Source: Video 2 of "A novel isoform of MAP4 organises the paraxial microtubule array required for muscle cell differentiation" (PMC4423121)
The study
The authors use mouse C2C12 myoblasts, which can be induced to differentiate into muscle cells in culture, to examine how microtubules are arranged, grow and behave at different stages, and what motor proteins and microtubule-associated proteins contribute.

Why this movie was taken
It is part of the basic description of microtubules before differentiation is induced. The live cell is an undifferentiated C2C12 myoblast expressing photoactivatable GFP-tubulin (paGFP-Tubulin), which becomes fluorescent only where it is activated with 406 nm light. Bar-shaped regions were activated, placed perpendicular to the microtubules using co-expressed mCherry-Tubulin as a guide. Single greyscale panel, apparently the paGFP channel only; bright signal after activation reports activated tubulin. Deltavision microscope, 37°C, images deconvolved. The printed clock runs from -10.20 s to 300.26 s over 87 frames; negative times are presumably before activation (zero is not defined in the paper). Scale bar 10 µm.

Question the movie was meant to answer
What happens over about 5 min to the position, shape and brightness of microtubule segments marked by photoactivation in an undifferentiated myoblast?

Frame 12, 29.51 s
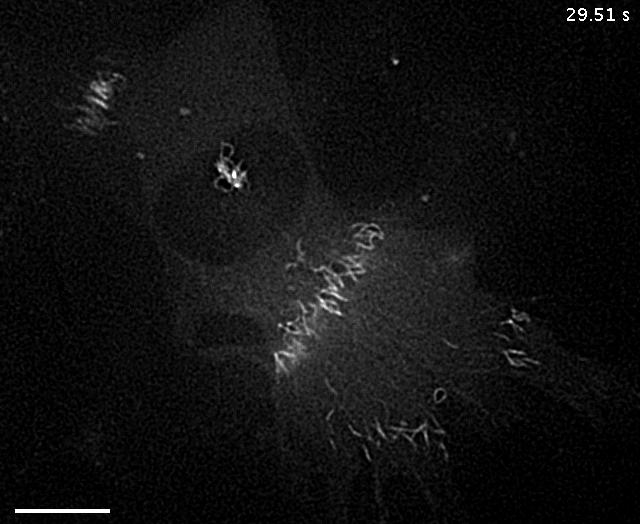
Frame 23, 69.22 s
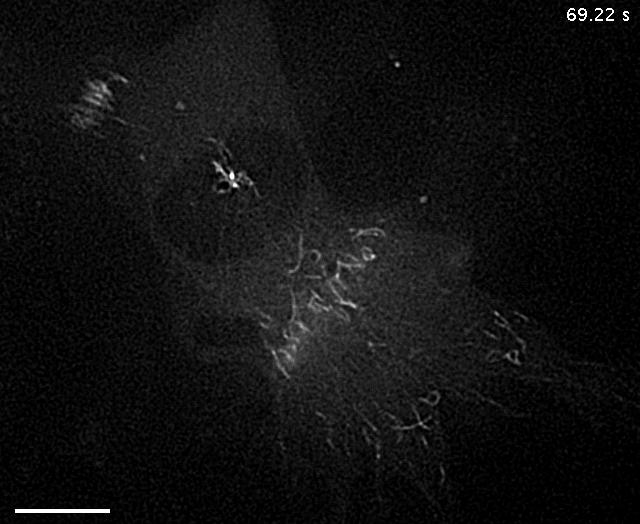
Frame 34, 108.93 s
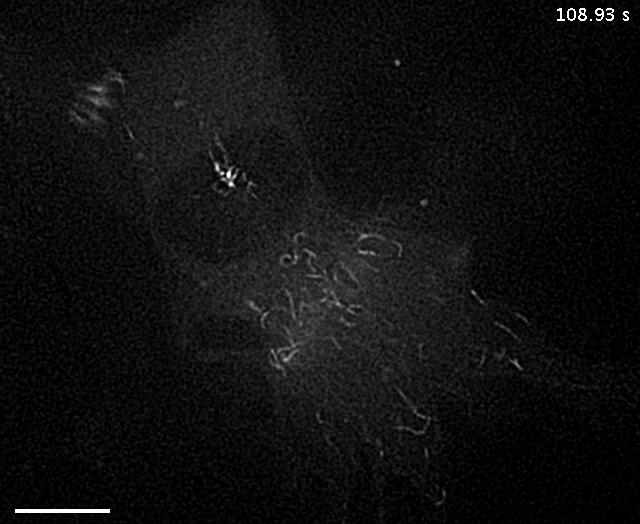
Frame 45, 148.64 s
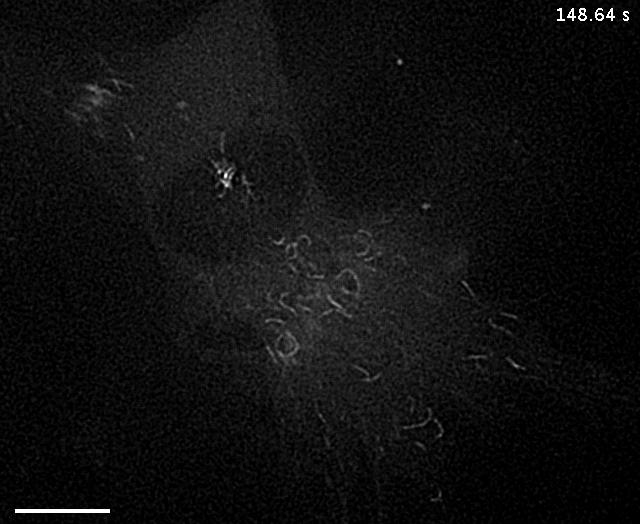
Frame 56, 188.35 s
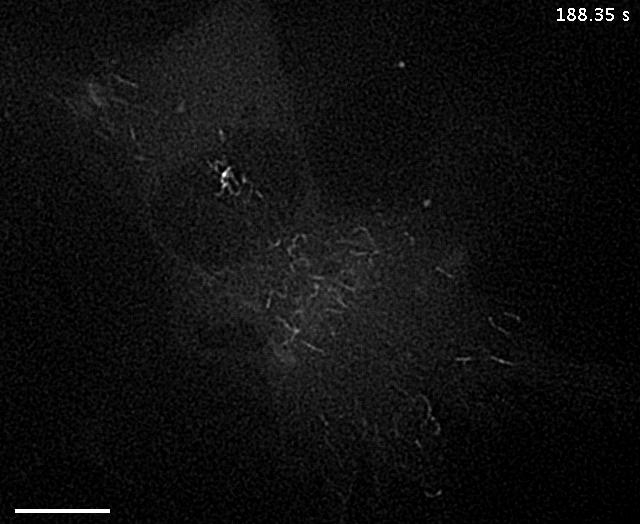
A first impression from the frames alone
Microtubule rings form again and again at one spot beside the lower bar. Frames: a marked filament curls into a ring about 1.3 µm wide near 22-33 s, opens to a hook on a stem, and a ring closes again near 76 s. After a bent, branched outline at 109-190 s, a ring about 2 µm wide stands there at 253-268 s. By eye, all of these lie within about 2 µm of each other over four minutes, while other segments of the same bar slide away. The notes stress a moving loop site in the long bar; here the site seems nearly fixed. Inference: a durable local feature, such as an adhesion, a stress-fibre crossing, a cortical motor patch or an organelle, may catch filaments and let motors wind them. More than one filament may take part, which would make the site, rather than the filament, the source of the looping.

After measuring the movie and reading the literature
Microtubules loop repeatedly near one cell edge
In one unspecialised muscle precursor cell, marked microtubules beside one bar curl into a ring at least three times in two minutes, but the rings wander by up to about 3.5 µm, at least two filaments form them in turn, and other filament-rich places in the same cell show ring shapes as often.

The claim was that one place beside the lower bar keeps making microtubule rings, so that the place, not the filament, is the cause. No motor or adhesion is imaged, so that cause cannot be tested; what can be tested, fixity and rarity, came out against it.

The rings are real, in one site of one cell. A filament rising from the bar curls at frame 7, closes on a stem at frames 10-13, opens to a hook, shortens, swings into an S at frame 22 and closes again at frames 24-25. These rings are 1.2-1.3 µm wide with a bright rim and dark hollow. From frame 34 a different, horizontal filament bends up its right end and closes at frame 37. That makes three clear closures. A fourth figure, at frames 74-80, consists of two strands and need not be a closed ring. The detector reports ring-like shapes in 19 of 84 frames, against at most 5 for straight rods, but these are a few episodes and include hooks.

The site is not fixed. Centres spread by up to 3.45 µm, and within 15 s the ring goes about 2 µm out and 2 µm back. Nor is it rare: 18% of filament-weighted positions have as many ring frames, with the caution that crowded bars give false closures. Nothing is visible there before activation. 'More than one filament' is right; 'nearly fixed' is not. In favour of a special zone, early loops stay in a compact patch while neighbours slide away.

The simplest account, inferred, is looping of moving segments with temporary hold points beside the concave edge. By eye, loops also occur in two of five other movies, kinesin-depleted and oMAP4-depleted. My automatic counts do not cleanly separate dynein-depleted from kinesin-depleted cells and show no excess after oMAP4 depletion, so dynein dependence is the paper's result, not mine.

The source paper shows this event: Figure 1E is this bar turned by a right angle, with arrows at the first ring. Its text describes looping in undifferentiated cells and proposes dynein as the cause. I did not open Figure 4 as an image. PMC4790857 reports dynein-dependent bends against transient pinning points in epithelial cells, and simulations of pinned filaments give curling and reversal.

What is left is one confined patch where two filaments looped in turn. A durable winding zone is not excluded; I give it 10-12%. Mapping many loops in many cells with adhesion and dynein markers would decide it.

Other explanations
1. Durable local feature catching filaments: about 12%. For: two filaments loop in succession within about 3.5 µm. Against: centre wanders, count not exceptional, nothing visible before activation. The direct test (markers, ablation) cannot be run.
2. One filament with a held end that keeps curling: fits frames 7-33, not frames 34 onward; about 8% as the whole account.
3. Projection of crossing filaments or deconvolution noise: very unlikely for frames 10-25 given frame-to-frame continuity, contrast and the null; open for the two-strand figure at frames 74-80. About 5% overall.
4. Drift: puncta tracking was jittery and cannot rule out slow drift of order 1-2 µm over 5 min, which could account for part of the early-late offset; it cannot explain 2 µm out and back in 15 s.

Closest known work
Nearest opened: PMC4423121 (source): same bar and first ring, looping in undifferentiated cells named and tied to dynein. It does not map where loops recur.
PMC4790857 (opened by keyword): in LLC-PK1 cells segments are transported towards stationary pinning points, typically lasting under 1 minute; bends relax on release; dynein inhibition reduces bends. Same: bend, release. Differs: kidney epithelial cells, bends, points on a filament's own contour.
PMC12056559 (opened by keyword): simulated filaments pinned at one end on motors curl, rotate and reverse; model only.
PMC2695802 (tried, not in the open collection): known only as cited in PMC4790857.
PMC11697242 (abstract only): local curvature in fibroblasts robust to vimentin and actin perturbation.
Left as new: only a description of one confined patch in one cell where two filaments looped in turn.

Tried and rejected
A loose ring detector (4167 hits) counted mesh cells and dense bars and was replaced by one demanding an empty centre and clear surroundings. Puncta tracking gave jitter, so no drift correction was applied. Cross-movie ring rates are confounded by scale and signal and partly go against motor dependence; they are reported but not relied on.

